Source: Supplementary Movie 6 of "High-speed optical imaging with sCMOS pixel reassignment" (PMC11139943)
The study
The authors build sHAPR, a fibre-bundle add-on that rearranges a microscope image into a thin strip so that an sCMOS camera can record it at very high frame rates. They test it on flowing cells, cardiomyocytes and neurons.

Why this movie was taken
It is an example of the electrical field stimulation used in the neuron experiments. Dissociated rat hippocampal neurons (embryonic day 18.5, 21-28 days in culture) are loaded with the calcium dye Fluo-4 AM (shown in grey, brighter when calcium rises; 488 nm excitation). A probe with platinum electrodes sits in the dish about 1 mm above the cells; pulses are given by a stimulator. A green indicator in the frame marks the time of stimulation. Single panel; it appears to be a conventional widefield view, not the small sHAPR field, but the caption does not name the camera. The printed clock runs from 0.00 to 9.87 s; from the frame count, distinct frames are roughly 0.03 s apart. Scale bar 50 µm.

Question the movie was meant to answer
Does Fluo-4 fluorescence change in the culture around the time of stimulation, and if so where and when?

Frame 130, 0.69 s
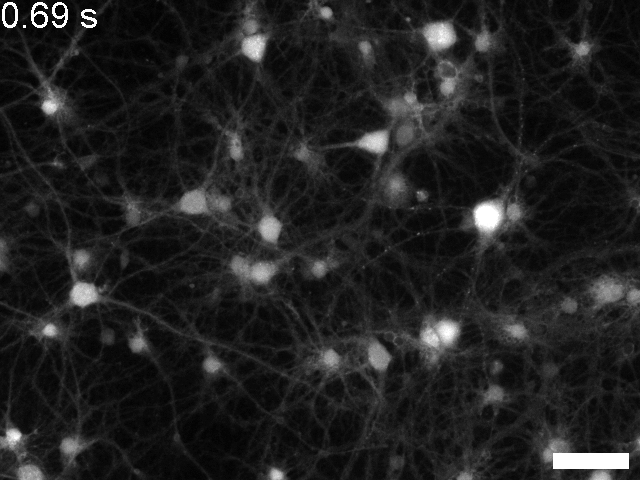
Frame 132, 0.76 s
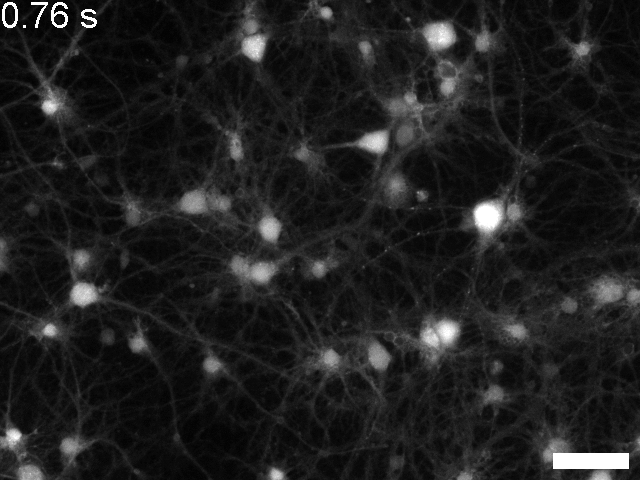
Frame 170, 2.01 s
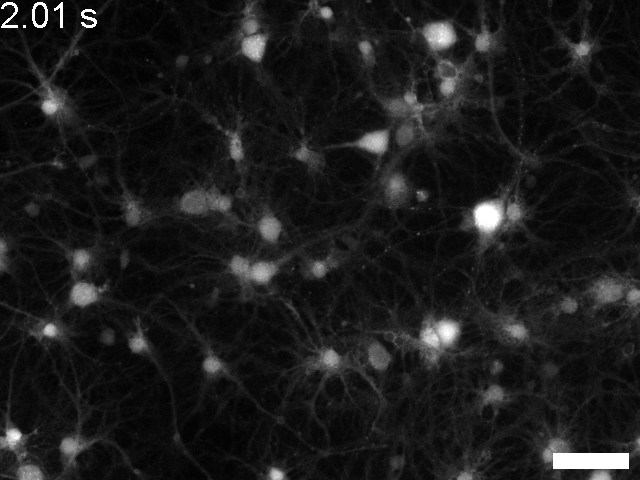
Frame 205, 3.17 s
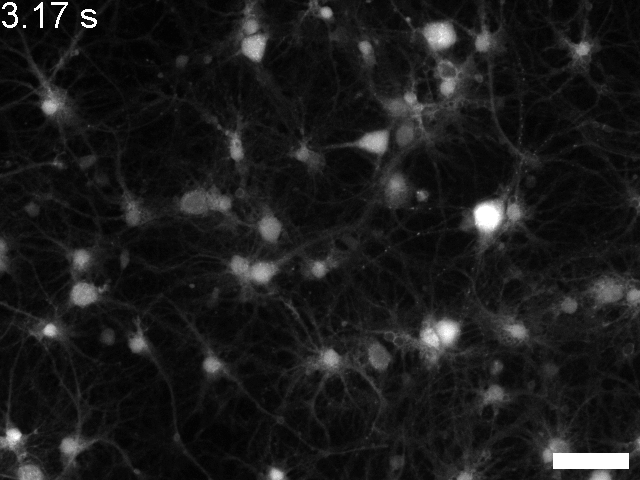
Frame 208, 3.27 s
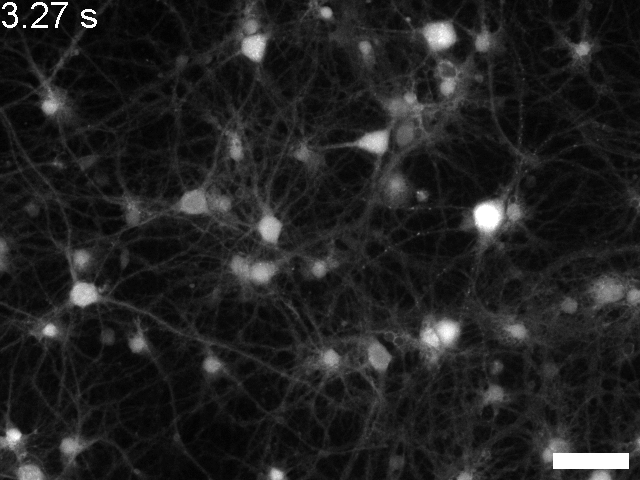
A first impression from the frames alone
Each marked stimulus evokes a multi-step calcium burst whose internal pattern varies but whose last step falls at a similar delay. Seen: Fluo-4 rises in the marked frame (faintly on the first trial) and again in later frames. The order was one rise and a pause, then two even steps, then a steady climb, then a large rise with a small second one. The final shared step came at 0.69, 3.33, 5.61 and 8.15 s, 0.10-0.13 s after the marks, and shared rises then stopped. Known: a single spike volley should give a fast rise and decay, and recurrent networks can fire late after a direct response. Inference: the pulse probably starts a short reverberation that a stereotyped process ends, such as inhibition, afterhyperpolarisation or vesicle depletion. An undocumented pulse train sampled at about 0.03 s could also give steps, so the stimulator protocol decides how interesting this is.

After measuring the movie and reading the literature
One marked shock, several near-synchronous calcium steps
After three of four marked electrical shocks nine measured neurons brightened in separate quick steps, and after the fourth in a drawn-out rise, with a pattern that changed from shock to shock; this may be a short burst echoing through the network, but repeated electrical pulses could also explain it.

The cause of this pattern is untested: there is no synaptic blocker and no stimulator record, and three other neuron clips do not clearly repeat it. What can be said is about nine responding cells in one movie.

A single volley of spikes should make a calcium dye jump once and then decay. Here, 28 of 36 cell responses contain two rises separated by a clear dip: all nine cells after the first, second and fourth shocks, but only one of nine after the third, which is a drawn-out climb. Rising ends three or four frames after the mark in 34 of 36 responses; one neuron rises again alone at 0.20 s and one stops early. Non-responding areas stay flat, and subtracting each cell's surroundings leaves 27 of 36. The first reader's core observation holds, but the second shock gives three steps and the fourth a large, a small and another large one.

Most cells share a pattern within a trial, and it changes between trials. Three of nine cells skip steps that others take. In two cells, step sizes look like multiples of one unit, suggesting single spikes; the rest are graded, and spike counting is inference.

A brief network burst fits this: a direct response, then rounds of recurrent excitation. I give it about 50%. Repeated electrical pulses remain serious, about 25%. My first, coarse fit made a fixed train look poor, but a refined one leaves 21% of the variance unexplained, and 14% if pulse efficacy varies by trial, against 9.5% for a free pattern per trial. The figure describes its stimulation as manual. Repetitive firing driven by the long pulse is a third option, about 22%: the Methods give 30 V for 300 ms, longer than most of these responses. The shared end time rests on four trials and 33 ms bins, so a stereotyped stopping process is only a suggestion.

In the other clips, two show one rise, and the third adds a brightening that is whole-field flicker. The paper treats each stimulation as producing one AP-evoked transient. Figures 4 and S7 sum repeats and fit one sigmoid over about 47 ms, so later steps would be missed.

Evoked responses lasting up to about 200 ms in cultured hippocampal networks are known from electrode arrays (PMC9413227), and reverberation after brief stimuli is well described (PMC4838830, PMC10170002, PMC4446271). New here is only a cell-by-cell view in one movie. Its practical use is a caution: a marked shock need not mean one action potential. Glutamate-receptor block with a logged stimulus would settle it.

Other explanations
1. Several electrical pulses per mark (manual triggering, switch bounce, undocumented train): about 25%. For: Fig. 4a calls its stimulation 'manual'; the steps are field-wide; pulses at fixed times with varying efficacy fit nearly as well (14% unexplained). Against: one pulse is documented; 3 of 9 cells skip steps others take (weak pulses could do that); efficacy must vary between trials; Movies 7/8 and 9 show one rise.

2. Repetitive firing driven by the long pulse itself (Methods and Fig. 4a: 30 V, 300 ms), perhaps synchronised by synapses: about 22%. For: if that duration is right, the field is still on at every step. Against: purely intrinsic firing should drift apart between cells, yet a held-out cell is predicted from the others to within 12%; firing stops well before 300 ms. It overlaps with the network-burst view.

3. Display, illumination, rolling shutter or spliced frames: under 3%. Non-responding areas are flat, there are no duplicates, the row gradient is mild.

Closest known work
Nearest: PMC9413227 (opened, passages): electrical pulses in cultured hippocampal networks; most give only an early response, usually decaying within 200 ms. Same: cell type, electrical stimulus, time scale. Differs: focal stimulation, electrode arrays.

PMC4838830 (opened, passages): brief wide-field light on cultured cortical networks gives a direct early response, then a reverberating late one. Differs: cortex, optogenetics, arrays.

PMC10170002 (opened, passages): single-pulse reverberation in cultured hippocampal networks, longer than 500 ms, ascribed to recurrent excitation ended by slow synaptic depression. Differs: one stimulated cell, patch clamp, longer.

PMC4446271 (opened, passages): single stimuli evoke bursts of 2-5 s in small cultures, up to 300 ms in slices.

PMC3805139 (opened, passages): whole-field light on cultured hippocampal networks; firing during the pulse is similar with synaptic blockers, which supports the direct-drive rival.

PMC5567348 (abstract only).

Left as new: a cell-by-cell Fluo-4 view of stepped rises in nine cells after field shocks, in one movie.

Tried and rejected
Illumination or display jumps: rejected, non-responding areas flat. Repeated frames: none. Rolling shutter: mild gradient only. Fixed pulse train: my first coarse fit (25% unexplained) overstated the case against it; refined fits leave 21%, or 14% with trial-varying efficacy, so pulses are not excluded. Repeat in Movie 10: flicker. Spontaneous bursts as reference: no soma jump above 6 SD between shocks; weak local jumps mostly at one spot. Late or pulse-offset response at +8 to +11 frames: 35 of 36 below 3 SD; r1 in trial 3 reaches 3.3 SD (3.9 ring-subtracted), so a small one in that cell is possible. Quantal steps as a general claim: narrowed to 2 of 9 cells.

